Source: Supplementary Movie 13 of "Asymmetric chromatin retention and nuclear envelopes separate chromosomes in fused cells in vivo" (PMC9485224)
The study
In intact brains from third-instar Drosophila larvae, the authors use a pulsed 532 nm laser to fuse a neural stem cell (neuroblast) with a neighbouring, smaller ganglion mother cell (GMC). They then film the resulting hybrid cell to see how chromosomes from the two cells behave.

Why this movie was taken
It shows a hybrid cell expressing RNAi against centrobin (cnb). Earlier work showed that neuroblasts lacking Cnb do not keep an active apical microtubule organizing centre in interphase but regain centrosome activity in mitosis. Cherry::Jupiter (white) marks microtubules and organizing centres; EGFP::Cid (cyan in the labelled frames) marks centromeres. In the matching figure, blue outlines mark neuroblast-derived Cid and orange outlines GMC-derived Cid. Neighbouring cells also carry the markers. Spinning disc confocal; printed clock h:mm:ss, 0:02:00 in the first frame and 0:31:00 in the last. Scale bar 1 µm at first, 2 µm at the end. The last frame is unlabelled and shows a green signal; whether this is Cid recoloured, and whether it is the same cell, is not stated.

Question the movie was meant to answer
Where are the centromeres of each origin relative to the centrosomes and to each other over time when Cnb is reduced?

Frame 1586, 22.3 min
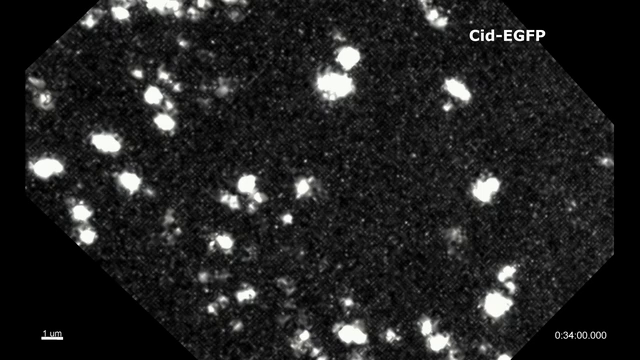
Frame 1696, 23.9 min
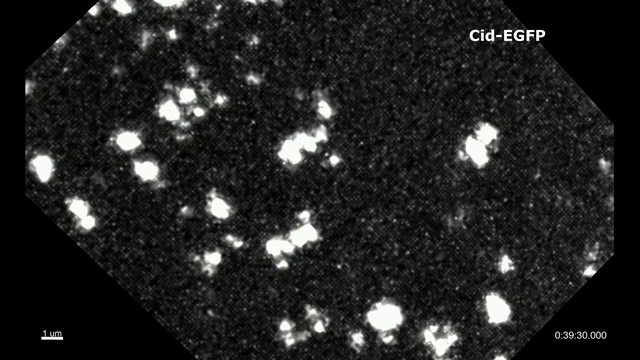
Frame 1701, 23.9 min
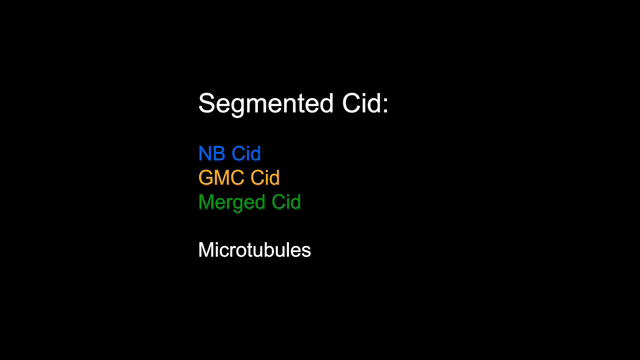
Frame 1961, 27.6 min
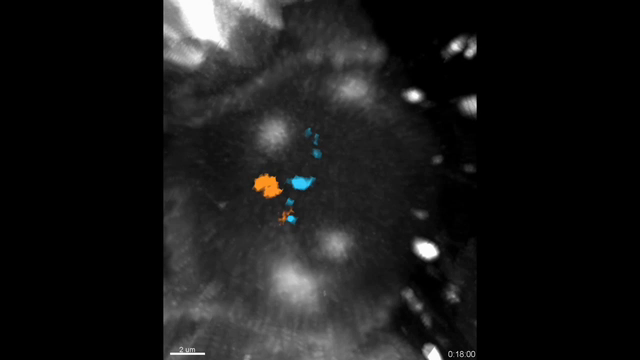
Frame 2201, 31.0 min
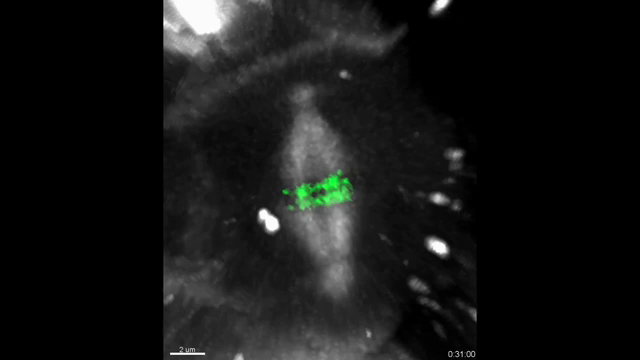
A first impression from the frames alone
The two genomes approach in a short step before spindle capture, resembling pronuclear migration. The centres of the segmented groups close from about 6 µm at 13:30 to under 3 µm at 14:30, with the GMC set travelling farther. In the Jupiter view no fibres enter the centromere space until about 23:00, roughly 8 min later, so kinetochore capture is unlikely to drive the meeting. Whole-nucleus transport by asters, dynein at the nuclear envelope or cytoplasmic flow would fit. The wild-type hybrid in the same study kept its GMC set near the starting side until a spindle formed. The step could therefore show that Cnb, through asymmetric organizing activity, normally holds the nuclei apart, but this is a single cell.

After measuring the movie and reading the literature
Two centromere sets meet before the spindle forms
In one fused fly brain cell with reduced Centrobin, the centromeres of the two parent cells come together about eight minutes before microtubules enter the nuclear space; the paper already plots this approach, and nothing in this single movie shows that whole nuclei moved or that Centrobin normally holds them apart.

What cannot be tested comes first. The movie has no nuclear marker, no motor or microtubule perturbation and one cell, so nuclear transport and a role for Cnb in holding nuclei apart are not shown.

The observation is real in that cell. In the segmented view the neuroblast and GMC centromere sets go from 6.1 µm apart at 13:30 to 2.9 µm at 14:30, and their nearest edges from 2.9 to 0.3 µm, on a background that shifts by no more than 0.1 µm. The raw Cid channel falls from 6.0 µm at 13:00 to 2.4 µm at 15:00, against a plateau step SD of 0.39 µm. Jupiter around the centromeres stays low until 23:00-23:30, then rises two- to fourfold, so visible spindle fibres did not cause the meeting.

Several measurements go against the first reading. The sets had closed by 3 µm at 7:00-9:00 and moved apart again, so the step is not isolated. Lower GMC blobs vanish from the colour mask at 14:00 while still visible in the raw frame; with matched blobs the approach survives but the GMC move halves. Unassigned spots join the neuroblast set at 8-9 min, so origin is uncertain.

Wild type also weakens it. In Movie 12 the distance falls from 9.4 µm at 5:00 to 5.0 at 8:00, starting 1.5-2 min before the Jupiter rise; the neuroblast set moves and the sets then stay 4-5 µm apart until about 13:00. In Movie 14 the GMC and neuroblast nuclear outlines meet while neuroblast lamin is continuous: 1 of 1 lamin movie, read from a picture. The neuroblast nucleus is about 8.5 µm wide, so centromere distance is a poor measure of nuclear distance.

The paper already has the core. Supplementary Fig. 7i plots a cnb RNAi hybrid whose curve, shifted by 6 min, matches mine (r = 0.987, seven points), with NEB at 23.5 min on the movie clock. Fig. 5h gives 9.6 against 0.73 min after NEB. By eye only 4 of 15 cnb RNAi cells and 1 of 9 wild-type cells meet before NEB, and none sits near -8.5 min, so an eight-minute lead is unusual and not visibly represented in the group plot.

My best reading, at about 55% and for this cell only, is centromere shift inside adjoining nuclei with some nuclear movement. Pronuclear-like transport, familiar from zygotes, remains possible but untested.

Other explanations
1. Whole-nucleus transport by asters or dynein (pronuclear-like), about 25% as the main cause. For: timing before fibre entry; Jupiter haze and an aster near the GMC Cid; in Movie 14 (1 of 1) the GMC-NB gap goes from roughly 2.5 µm at frame 100 to contact by frame 106 with NB lamin continuous (read from the image; contact in a projection could hide a gap in depth). Against the Cnb part: that cell is wild type. Untested: dynein, flow.

2. Segmentation or identity change, about 10% as the whole cause. For: the area halves at 14:00; unassigned bridging blobs. Against: the raw channel shows the fall, and it remains with matched blobs.

3. Nuclear rotation or deformation, about 30% as a contributor. Reviewer 3 raised it; the authors replied that they had seen no evidence of rotation. No marker here decides.

4. Kinetochore capture by spindle fibres, about 5%. Against: no fibre rise until 23:00. Astral microtubules below detection are not excluded; the paper makes the same reservation.

5. Stage drift or view change, under 3%: background shift at most 0.1 µm. A depth change cannot be measured in a projection; the paper's distance plot shows the same fall.

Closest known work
PMC9485224 (source; opened): nearest. Same cell type, very probably the same cell and distance-time curve, same early loss of separation. It does not describe the 30-s detail or name whole-nucleus transport. What is left as new: only the time resolution and the rebound-then-step shape, which its 3-min plot already outlines.

PMC7072840 (review of pronuclear positioning; opened, passages): asters capture the female pronucleus and carry it by dynein before envelope breakdown. Same general idea; differs in being zygotes.

PMC2850381 (BICD2 and dynein at nuclear pores in G2; abstract only): keeps nucleus and centrosomes together at mitotic entry, mammalian cells.

PMC7433902 (Centrobin and Polo in neuroblast centrosome asymmetry; abstract only): background, no fusion.

PMC12239628 (ELYS and parental chromosome arrangement in Drosophila zygotes; abstract only): juxtaposed parental sets, not a somatic hybrid.

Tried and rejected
- Diffuse nuclear Cid haze as an NEB clock: no sharp drop; halo from bright spots dominates. Not used.
- Jupiter-exclusion map to see one or two nuclear voids: asters and haze swamp it; inconclusive.
- Camera or view change: rejected, background shift at most 0.1 µm.
- Segmentation dropout as the whole source: rejected, but it inflates the GMC move.
- Other time offsets against Supp. Fig. 7i: r = 0.71-0.94 with 6 points, against 0.987 at 6 min with 7 points.
- Automatic lamin outlines in Movie 14: neighbouring nuclei merged in the mask, so the gap is read from the picture, not measured.
- Corrected from my first version: the Fig. 5h count is four cnb RNAi points below zero including the one near -24, not four plus one.

